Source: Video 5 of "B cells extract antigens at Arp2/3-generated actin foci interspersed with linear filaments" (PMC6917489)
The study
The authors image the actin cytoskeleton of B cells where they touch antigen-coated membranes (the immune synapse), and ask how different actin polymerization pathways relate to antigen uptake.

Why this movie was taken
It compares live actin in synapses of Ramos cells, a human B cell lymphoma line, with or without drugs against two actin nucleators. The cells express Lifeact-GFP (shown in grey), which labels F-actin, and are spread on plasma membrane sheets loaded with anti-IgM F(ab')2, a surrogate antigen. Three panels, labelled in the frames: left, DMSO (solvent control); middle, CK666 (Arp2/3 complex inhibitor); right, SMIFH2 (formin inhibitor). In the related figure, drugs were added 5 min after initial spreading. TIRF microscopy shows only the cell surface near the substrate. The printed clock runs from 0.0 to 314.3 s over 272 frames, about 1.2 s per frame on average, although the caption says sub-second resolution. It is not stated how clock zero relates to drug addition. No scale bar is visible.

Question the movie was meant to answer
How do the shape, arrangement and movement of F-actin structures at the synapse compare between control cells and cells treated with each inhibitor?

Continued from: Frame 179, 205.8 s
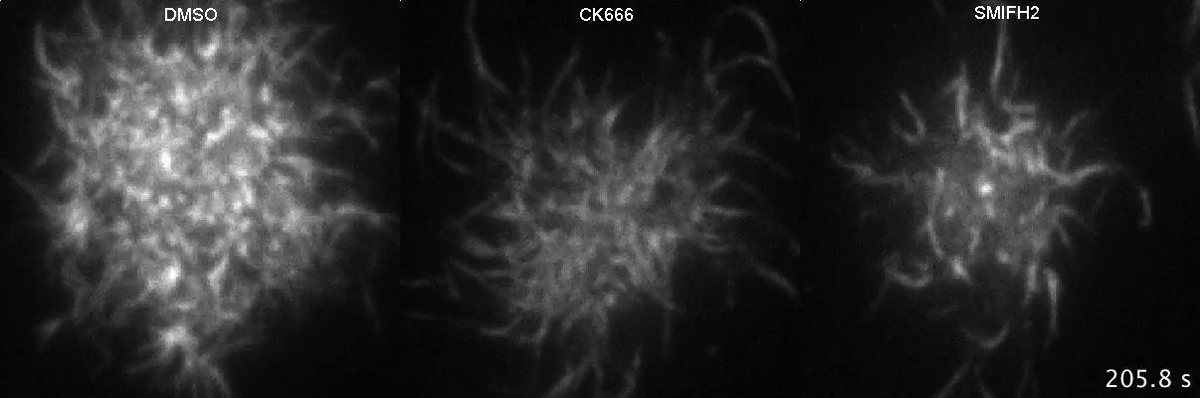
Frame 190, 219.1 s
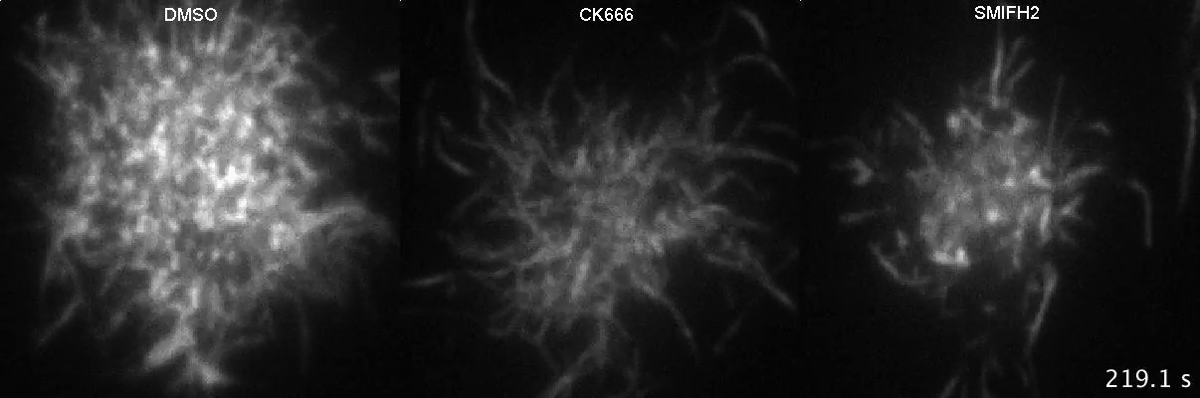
The control synapse gives its clearest case yet of an actin site that goes quiet and then re-forms. The focus left of centre lasts until about 209 s, thins to a faint streak by 211 s, then rebuilds at nearly the same place as a larger patch by 212-216 s and weakens again by 219 s. Retained Arp2/3 activators would explain this, although filaments converging there could too. To its right, scattered foci join into ridges around an actin-poor pocket by 216 s, which then partly fills, while a thick bundle forms at the lower edge.

The CK666-treated cell opens gaps among its central fibres as those on one flank lengthen or align into straighter bundles. Its compact flank spot holds until about 217 s, at a place where these fibres converge, so bundling could maintain it.

The SMIFH2-treated cell dims its central focus from about 212 s and loses it by 215 s. Actin forms a ring at the spike base from about 207 s, which is breaking into spots by 219 s as the spike forks, and a separate edge patch grows from 214 s into a short bar. Local nucleation or bundle bending could produce these shapes.

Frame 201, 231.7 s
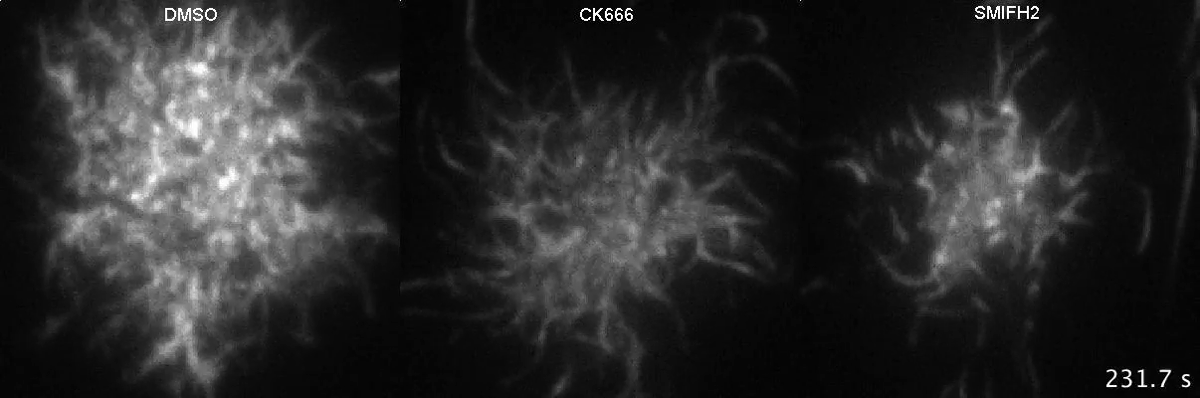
The control synapse now holds one actin focus while its neighbours turn over, so foci differ widely in lifetime. The patch right of centre condenses into a compact focus by about 223 s and stays, drifting slightly, to 232 s. A second focus, brightening to its left from 223-225 s, gains a diagonal ribbon by 232 s, again fitting elongation or bundling from a probable Arp2/3 site. Above them, an arc at 230 s becomes a bright patch beside an actin-poor pocket. Sustained nucleation could maintain the lasting focus, though slow disassembly would too.

The CK666-treated cell loses its straight bundles on one flank as nearby fibres bend and join into angular loops from about 224 s, compatible with sliding or myosin-driven buckling.

The SMIFH2-treated cell loses its edge bar by about 227 s but keeps two compact foci through most of the interval, one central and one at its margin where a fibre leaves. Foci lasting this long while formins are inhibited fit continuing Arp2/3 activity, though converging fibres could hold the marginal one. A hooked fibre appears beside a straight peripheral one by 223 s and the two meet in an arch by 226 s, which fades, so bending as well as turnover reshapes its remaining fibres.

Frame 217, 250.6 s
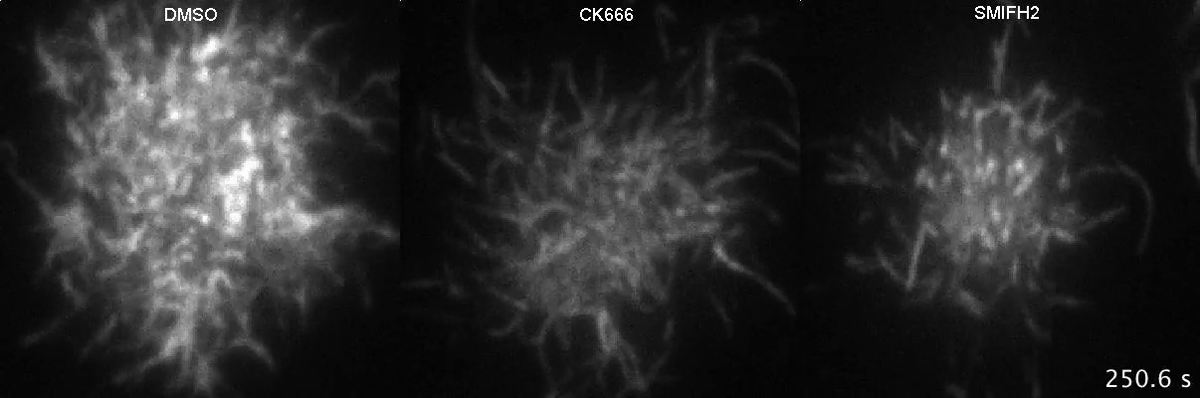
The control synapse gathers actin from a field of separate foci into its largest assembly since about 170 s. The long-lived focus right of centre opens into a ring-like cluster by 237 s and breaks into ridges by 241 s. A patch then builds at nearly the same place by 244 s and lengthens until 251 s toward a second focus above it, present since about 235 s, which ends up at or next to its tip. Clustered nucleation, probably by Arp2/3, spreading between active sites would explain this, though contraction could also pull foci together. The diagonal ribbon fades by about 241 s.

The CK666-treated cell resolves its angular loops into one long flank fibre by 244 s and thickens a separate bundle at its lower edge, so it gains bundles while its centre stays fine, with a diffuse bright patch on one side rather than a field of foci.

The SMIFH2-treated cell holds several bright spots and a short bright rod at about 239-242 s, then lines its centre with many short rods by 247-251 s. Its forked spike closes into one, and two outer segments become a continuous arch by 246-250 s, compatible with bundling or residual elongation.

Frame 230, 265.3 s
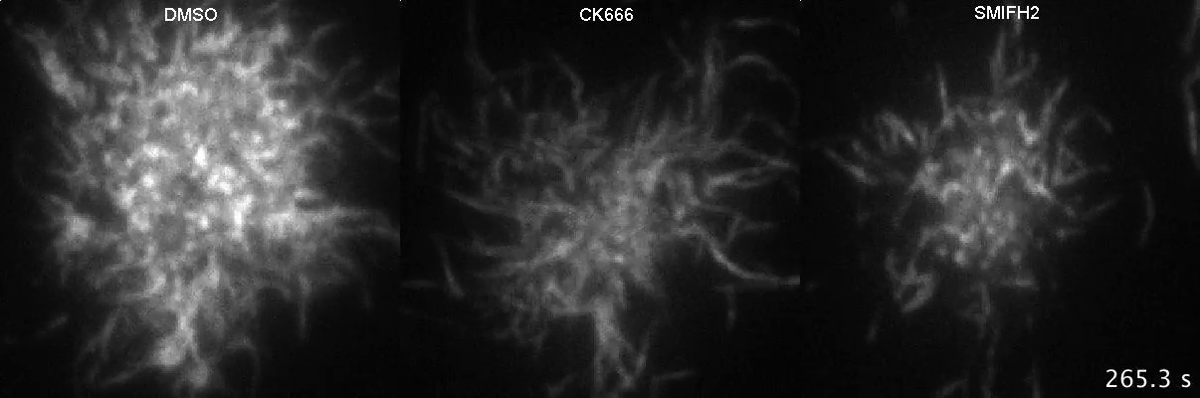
The control synapse breaks up its large actin assembly and spreads actin back into many foci, so this concentration was temporary. The assembly retracts from its lower end by about 255 s and separates into foci by 258 s, as a neighbouring focus on its outer side brightens and then fades. From 261 s new foci appear across the centre; one cluster becomes ring-like by 263 s and reopens into pieces by 265 s. Faster disassembly with probable Arp2/3 nucleation at dispersed sites would explain this, though relaxation of a contracted mesh could contribute.

The CK666-treated cell keeps its long flank fibre and lower-edge bundle throughout, while its fine centre coarsens into curved fibres with gaps by 261-265 s, compatible with bundling.

The SMIFH2-treated cell condenses part of its rod-filled centre into one bright patch from about 255 s, which lasts until about 263 s and gives way to a zigzag of short bundles by 265 s. Such a patch could be a focus of Arp2/3 nucleation or gathered filaments. Its arch loses the inner part by 255 s, leaving an outer segment. A small loop forms at the end of a straight edge bundle from about 256 s and replaces it by 265 s, suggesting severing or bending alongside turnover.

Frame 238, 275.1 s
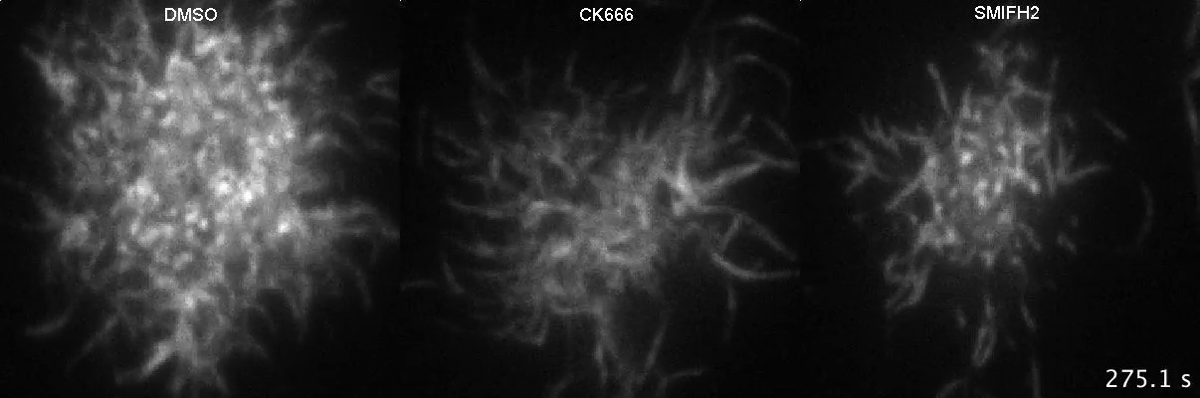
The control synapse sustains a ring-shaped actin structure for several seconds, suggesting that a local nucleation zone can organise around an actin-poor core. The ring-like cluster tightens into a clear ring by 269-270 s, shrinks around an inner focus by 272 s and becomes a pair of foci with a neighbour by 274-275 s. Probable Arp2/3 activity at its rim could shape it, though membrane bending could also darken the core. An elongated focus beside it is lost by 269 s, while a small focus below lasts throughout and a pocket opens above, so neighbouring sites turn over independently.

The CK666-treated cell splits its lower-edge bundle into diverging fibres from about 269 s, and flank fibres meet at a bright node by 275 s. Bundling or overlap would explain the node better than a control-like focus.

The SMIFH2-treated cell dismantles its long spike, present since the start: it forks by 268 s, becomes a frame of short pieces by 270-272 s and frays by 275 s, as severing, bending or partial loss of contact would do. Its central zigzag turns into spots by 272 s, then into short rods around pockets. A lower fibre separates from the centre by 272 s, while the outer arch segment persists.

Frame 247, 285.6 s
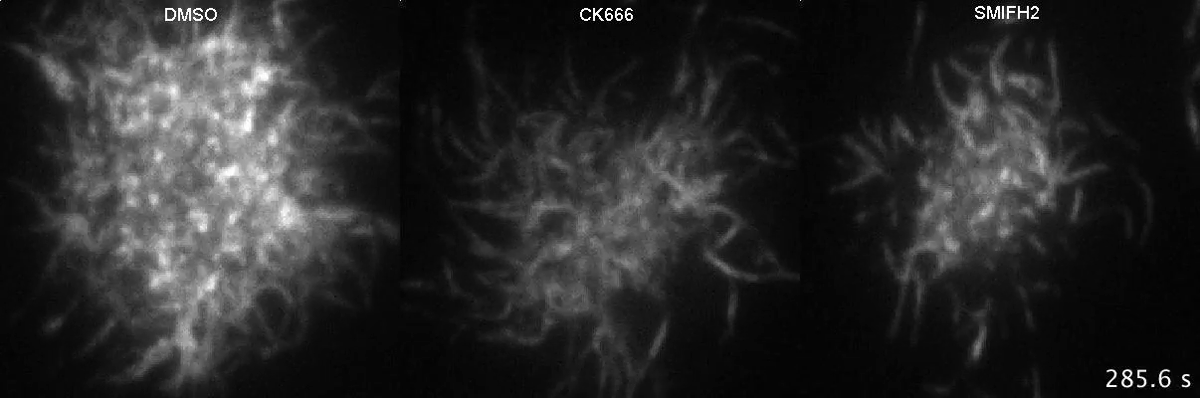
The control synapse keeps several actin sites active for about 10 s while material around them turns over. One partner of the central pair swells into a patch by about 279-281 s and then fades, while the other gives way to two small foci that join into a short ridge by 286 s. The small focus below bends into a hook by 281 s and weakens, and a focus at the base of the peripheral fibres stays bright throughout. Sustained, probably Arp2/3-driven nucleation could hold such a site beside the fibres, though converging fibres could also brighten it.

The CK666-treated cell loosens its bright flank node by 286 s, which supports bundling or overlap, and its centre opens into curved fibres around one patch that stays bright throughout.

The SMIFH2-treated cell turns spots into short rods by 281 s, then regains longer curved fibres along its upper edge by 286 s. Its lower looped fibre becomes a straight bundle by 281 s, as closing or crosslinking would produce. Residual elongation or joining of existing filaments could lengthen the others.

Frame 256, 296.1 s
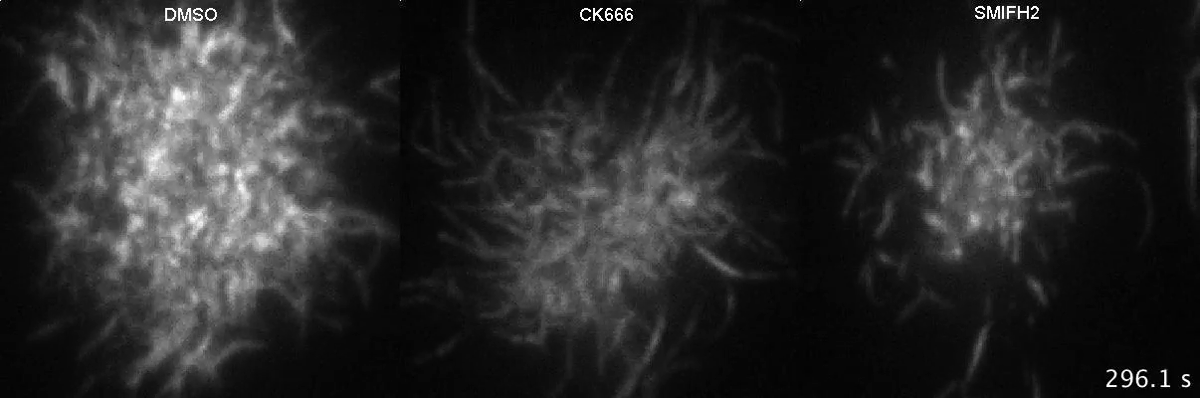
The control synapse again turns an actin focus into a linear structure, and here the two overlap in time. The short central ridge condenses into a compact focus by about 290 s. A strand then appears beside and below it by 293 s and lengthens by 295 s as the focus fades. Filaments from a probable Arp2/3 site could be elongated or bundled into the strand, although a separate fibre passing the site remains possible. The focus at the base of the peripheral fibres elongates at 289 s and is lost by 293 s, ending its long hold, while a lower focus lasts throughout and an upper one strengthens.

The CK666-treated cell opens its flank loop and keeps one straight, bright segment, while its centre regains finer radial order by 293-296 s with only a few compact spots where fibres meet.

The SMIFH2-treated cell breaks the fibres below its centre into short pieces by about 289 s, compatible with severing or lost contact. Its lower isolated bundle persists, and bright spots remain at the lower edge of the centre, so some actin structures endure as others fragment.

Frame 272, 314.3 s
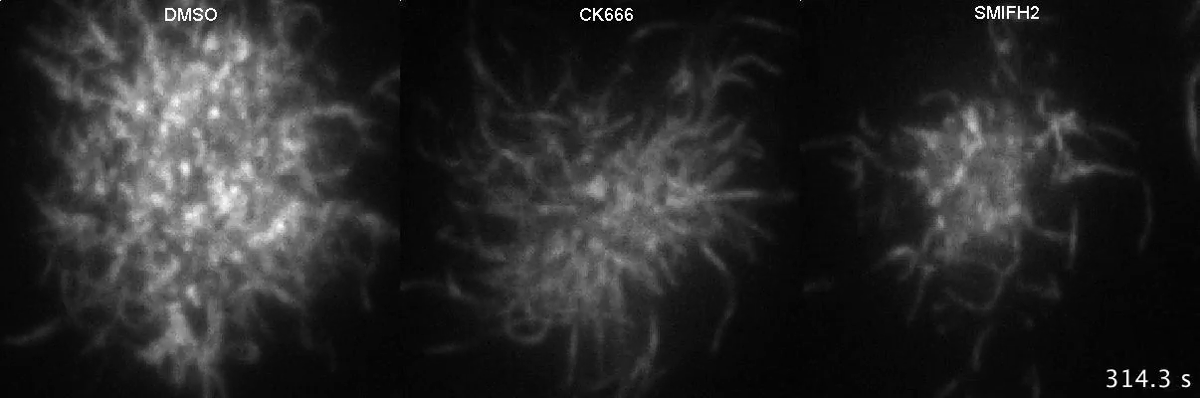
The control synapse ends in another focus-rich state, made by actin assembly beside sites that are fading. The upper focus disperses by about 300-302 s and the strand breaks into spots. A short row of foci forms near its upper end by 305 s and is gone by 311 s, while the lower focus dims but stays traceable. By 314 s separate foci and a central patch return, as repeated, probably Arp2/3-driven nucleation would produce.

The CK666-treated cell bends its straight flank segment into a curved fibre by about 302 s and forms a small loop at its lower edge by 311-314 s. Its fibres thus stay flexible and radial, around a central bright spot traceable since about 282 s that could mark overlap or bundling.

The SMIFH2-treated cell trades central spots for a smoother centre edged by bundles from about 309 s, as its lower bundle fades.

Across the movie, Arp2/3 inhibition fits loss of the foci-rich mesh with fibres spared and a more slowly changing centre, whereas SMIFH2 leaves a smaller array that remodels about as fast as the control, but one cell each cannot prove this.

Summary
A B cell builds an actin-rich synapse to read antigen on another membrane and pull it off. In other work, Arp2/3 makes branched networks and foci, formins elongate unbranched fibres, and myosin IIa helps B cells extract membrane antigen [PMC5986709]. The control cell keeps a dense mesh with radiating fibres from 0 to 314 s, while the actin within it turns over in seconds. Foci merge or disperse (about 27-45 s), return (64-69 s), gather into large assemblies (about 170 and 250 s), break up again, and end as separate foci (314 s). Local nucleation balanced by disassembly probably sustains this, with contraction possibly helping. The CK666-treated cell has a dimmer array of long, curved fibres that bend, bundle and splay. It lacks a comparable foci-rich mesh but holds a few compact nodes where fibres meet, one for about 50 s (149-202 s). The SMIFH2-treated cell starts with a sparse tangle, a long spike and a few bundles. It gains a fuller centre by about 145 s, shows short-lived and lasting foci (88-100 and 219-230 s), loses its spike at 268-275 s, and ends smoother and edged by bundles. Lifeact signal rises in all three cells, about 1.2-fold, 1.4-fold and 2-fold, so none is steadily losing its synaptic actin.

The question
Partly. The control combines a dense, foci-rich mesh with peripheral fibres. With CK666, long fibres dominate and bright spots are weaker and sit on converging fibres (compare 0, 100 and 250 s), as expected if Arp2/3 builds the foci; in mouse B cells, CK-666 also shortened the lifetime of actin foci [PMC10715734]. With SMIFH2, the array is smaller, yet it forms foci, spots and short rods, and some long fibres persist. Movement differs too: the central pattern falls to a correlation of 0.5 after about 8 s in the control and SMIFH2 cells but only after about 15 s in the CK666 cell, so the foci-rich actin is probably the faster-changing part. One cell per condition, unknown drug timing, possible differences in Lifeact level or membrane contact, and SMIFH2's inhibition of myosins [PMC8121067] prevent a firm causal conclusion.

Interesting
1. Some control foci vanish and re-form almost in place (about 205-216 s). Retained Arp2/3 activators or antigen clusters could mark such sites. Moderate confidence in the recurrence, low in the cause. Image Lifeact with labelled WASP or N-WASP and antigen, and compare recurrence with randomised positions.

2. The CK666-treated cell's nodes can outlast most control foci (149-202 s) with fibres still leaving them. They may be bundling or anchoring points rather than Arp2/3 foci, or sites of incomplete inhibition. Moderate confidence in the persistence, low in the cause. Image Lifeact with labelled ARPC2 and a formin or crosslinker under CK666.

3. The SMIFH2-treated cell's Lifeact signal about doubles by 145 s. Actin or Arp2/3 activity freed from formin use could feed it; waning inhibition or closer contact could too. Its spots then double in a single step at about 179 s as the whole synapse sharpens, so that later gain may be contact or focus. Moderate confidence in the early rise, low in the cause. Repeat with timed drug addition, a membrane marker, Arp2/3 co-inhibition and formin knockdown.

